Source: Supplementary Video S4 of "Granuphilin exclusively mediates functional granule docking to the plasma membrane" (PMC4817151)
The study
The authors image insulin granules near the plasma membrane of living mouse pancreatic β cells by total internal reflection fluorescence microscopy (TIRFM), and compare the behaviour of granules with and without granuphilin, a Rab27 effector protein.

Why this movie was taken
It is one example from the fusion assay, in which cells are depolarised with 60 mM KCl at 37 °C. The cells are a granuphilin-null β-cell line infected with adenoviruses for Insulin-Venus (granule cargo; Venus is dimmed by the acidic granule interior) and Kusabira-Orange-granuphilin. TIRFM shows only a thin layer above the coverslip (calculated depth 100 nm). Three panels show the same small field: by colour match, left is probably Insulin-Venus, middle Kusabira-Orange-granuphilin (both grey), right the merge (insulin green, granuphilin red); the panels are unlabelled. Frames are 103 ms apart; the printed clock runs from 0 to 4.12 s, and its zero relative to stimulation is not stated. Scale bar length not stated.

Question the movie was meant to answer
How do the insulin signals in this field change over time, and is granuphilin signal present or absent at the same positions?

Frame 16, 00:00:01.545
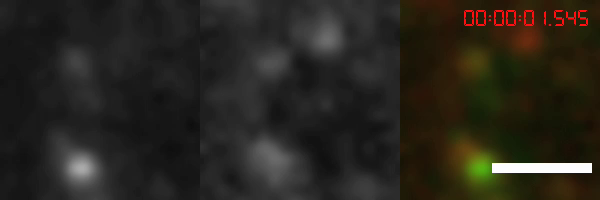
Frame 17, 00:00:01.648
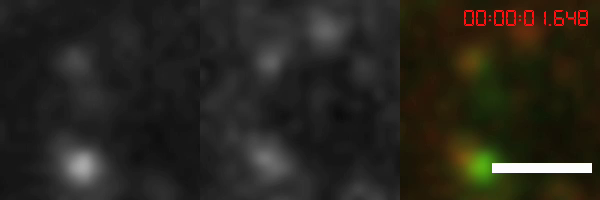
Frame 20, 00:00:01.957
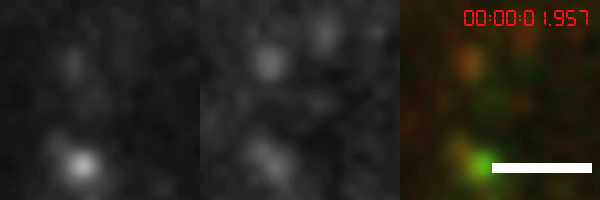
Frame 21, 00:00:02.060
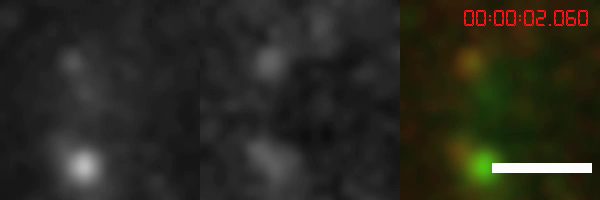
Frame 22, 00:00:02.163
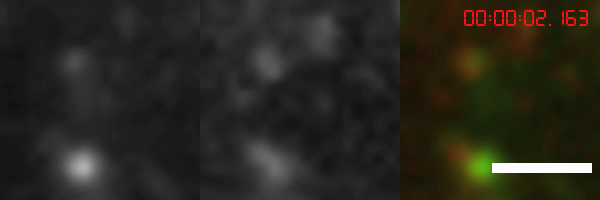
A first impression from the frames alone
Insulin cloud appears already spread, from a site with no detectable granuphilin-bearing granule. Frames: Insulin-Venus is low at 1.957 s, forms a broad rounded haze at 2.060 s and has lost its central peak at 2.163 s. Granuphilin at the cloud's centre stays near background, and both established granules keep their cargo. Established: fusion neutralises the granule and lets Venus brighten and spread. Inference: a granule with little or no detectable granuphilin fused and lost much of its cargo within one 103 ms frame, while its granuphilin-associated neighbours stayed closed. The missing compact flash is the unusual part. The pore may have opened very widely, the granule may have held mostly soluble cargo, or the source may lie slightly off the apparent centre. The event is weak and is one example only.

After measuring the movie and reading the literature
Undocked insulin granule seems to release within one frame
In one 0.1-second frame a broad, weak puff of insulin appears where no clear insulin granule had been sitting, which is the ordinary look of a granule that arrives and fuses between two camera frames, and this is what the authors made the clip to show.

What could not be tested comes first. This is one event, sampled every 103 ms, in processed and compressed images. The source position, the pore and the cargo's solubility are not measured.

A beta cell releases insulin when a granule fuses with the plasma membrane: Venus brightens as the acid is neutralised and the cargo spreads. The first reader saw a cloud already spread, with no flash before it and no granuphilin at its centre, and suspected an unusual pore or cargo.

The cloud is real. In frame 21 the insulin panel rises about 10 s.d.. The added light is a round bump three times wider than a resting granule (sigma 45 against 13.5 px) and falls with radius, so it is not a lamp step. It has mostly gone by frame 22, and both established granules keep their insulin. No compact flash is found inside it; one weaker than about a third of the upper granule could have been missed.

The claim of a source free of granuphilin needs narrowing. The fitted centre does not change, but a faint granuphilin spot lies about 15 px away, at the edge of the position uncertainty. It has no visible insulin and does not dim, though the dimming expected at fusion is small. In 3 of 3 S3 cases, clouds peak several pixels from the granule that was lost, so a cloud's centre is a poor guide to its source. Just before the event, frames 17-20 show a slightly raised point-like insulin signal, so a dim granule there is not excluded.

The missing flash is not surprising. In S5, the only other clip at this rate, a resident flashes in one frame and has an equally broad cloud in the next. A compact stage that short can fall between images, more so because the colours are taken in sequence. In NPY-Venus work many fusions lose their cargo within 100 ms without a flash. An exceptional pore is possible, but nothing requires it.

The source paper names this video as its example of a 'passenger', a granule that enters the field and fuses within one frame with no granuphilin seen. It counts passengers in Figure 3 and warns that granuphilin before fusion cannot be judged. Later work from the group reports no granuphilin-positive passengers. Only the cloud's shape goes unmentioned.

My reading: an ordinary passenger fusion near the apparent centre, about 70% likely, with a displaced source as main rival. Whether passengers empty faster than residents would need many events at 5-10 ms. Interest is low because the finding is the movie's declared subject.

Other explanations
1. Source elsewhere (off the apparent centre or outside the crop), cloud filling the gap under the cell. For: in 3 of 3 S3 cases the cloud peaks 4-13 px from the lost granule, up to about 2 um if its unlabelled bar is 10 um. Against: this cloud is round, well fitted and mid-field, and both visible insulin granules remain. Probability 0.15.
2. A dim granuphilin-poor resident fused, perhaps the faint insulin streak. For: raised point-like signal in frames 17-20. Against: streak is 42-48 before, 61 in frame 21, 47 in frame 22 and 40-47 in nearly all later frames, no clear loss. Probability 0.1.
3. The granuphilin spot at (118,105) marks the source. Against: no insulin spot there and no granuphilin loss. The S5 granule fell from about 190-205 to about 141, but in a fixed box while it moved, so that drop may be exaggerated; the paper's mean loss at time zero is only 11%, so this test is weak. Probability 0.05.
4. Lamp flicker or display step: rejected; the rise falls with radius and the granuphilin panel does not rise. Below 0.03. A small rise in frame 41 was not explained.
5. Exceptionally wide pore or soluble cargo: an added mechanism, not excluded, not needed. Probability 0.05.

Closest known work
PMC4817151 (opened; text, Figs 2-4): same event and reading; does not describe cloud shape.
PMC9988257 (passages opened): same group; passengers invisible until fusion; no granuphilin-positive granules showed passenger or visitor exocytosis; differs in glucose stimulation and islet cells.
PMC10511056 (passages opened): same group and reporter, same classes; about Munc13.
PMC6557626 (passages opened): beta cells with NPY-Venus; full fusions lose cargo suddenly, mostly within 100 ms, without a flash. Differs: granule visible beforehand.
PMC3471824 (search abstract only): newcomer granules fuse without docking.
Left as new: only the description of this one cloud's shape.

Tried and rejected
Uniform illumination step. Hidden compact flash: none above null, with injection test showing 5-10 counts would be missed. Arrival of a granule in frames 17-20: inconclusive, slightly above null. Pre/post maps: changes in the cloud area (minimum z -4.8 insulin, -5.7 granuphilin) barely exceed null (-4.5, -4.7), with larger changes elsewhere from slow motion, so not interpretable. Locating the S4 field in S3 by template matching failed. S3 automatic transient list includes many moving granules, so no rate of flash-free clouds is claimed. Literature searches for flash-free clouds: nothing closer.

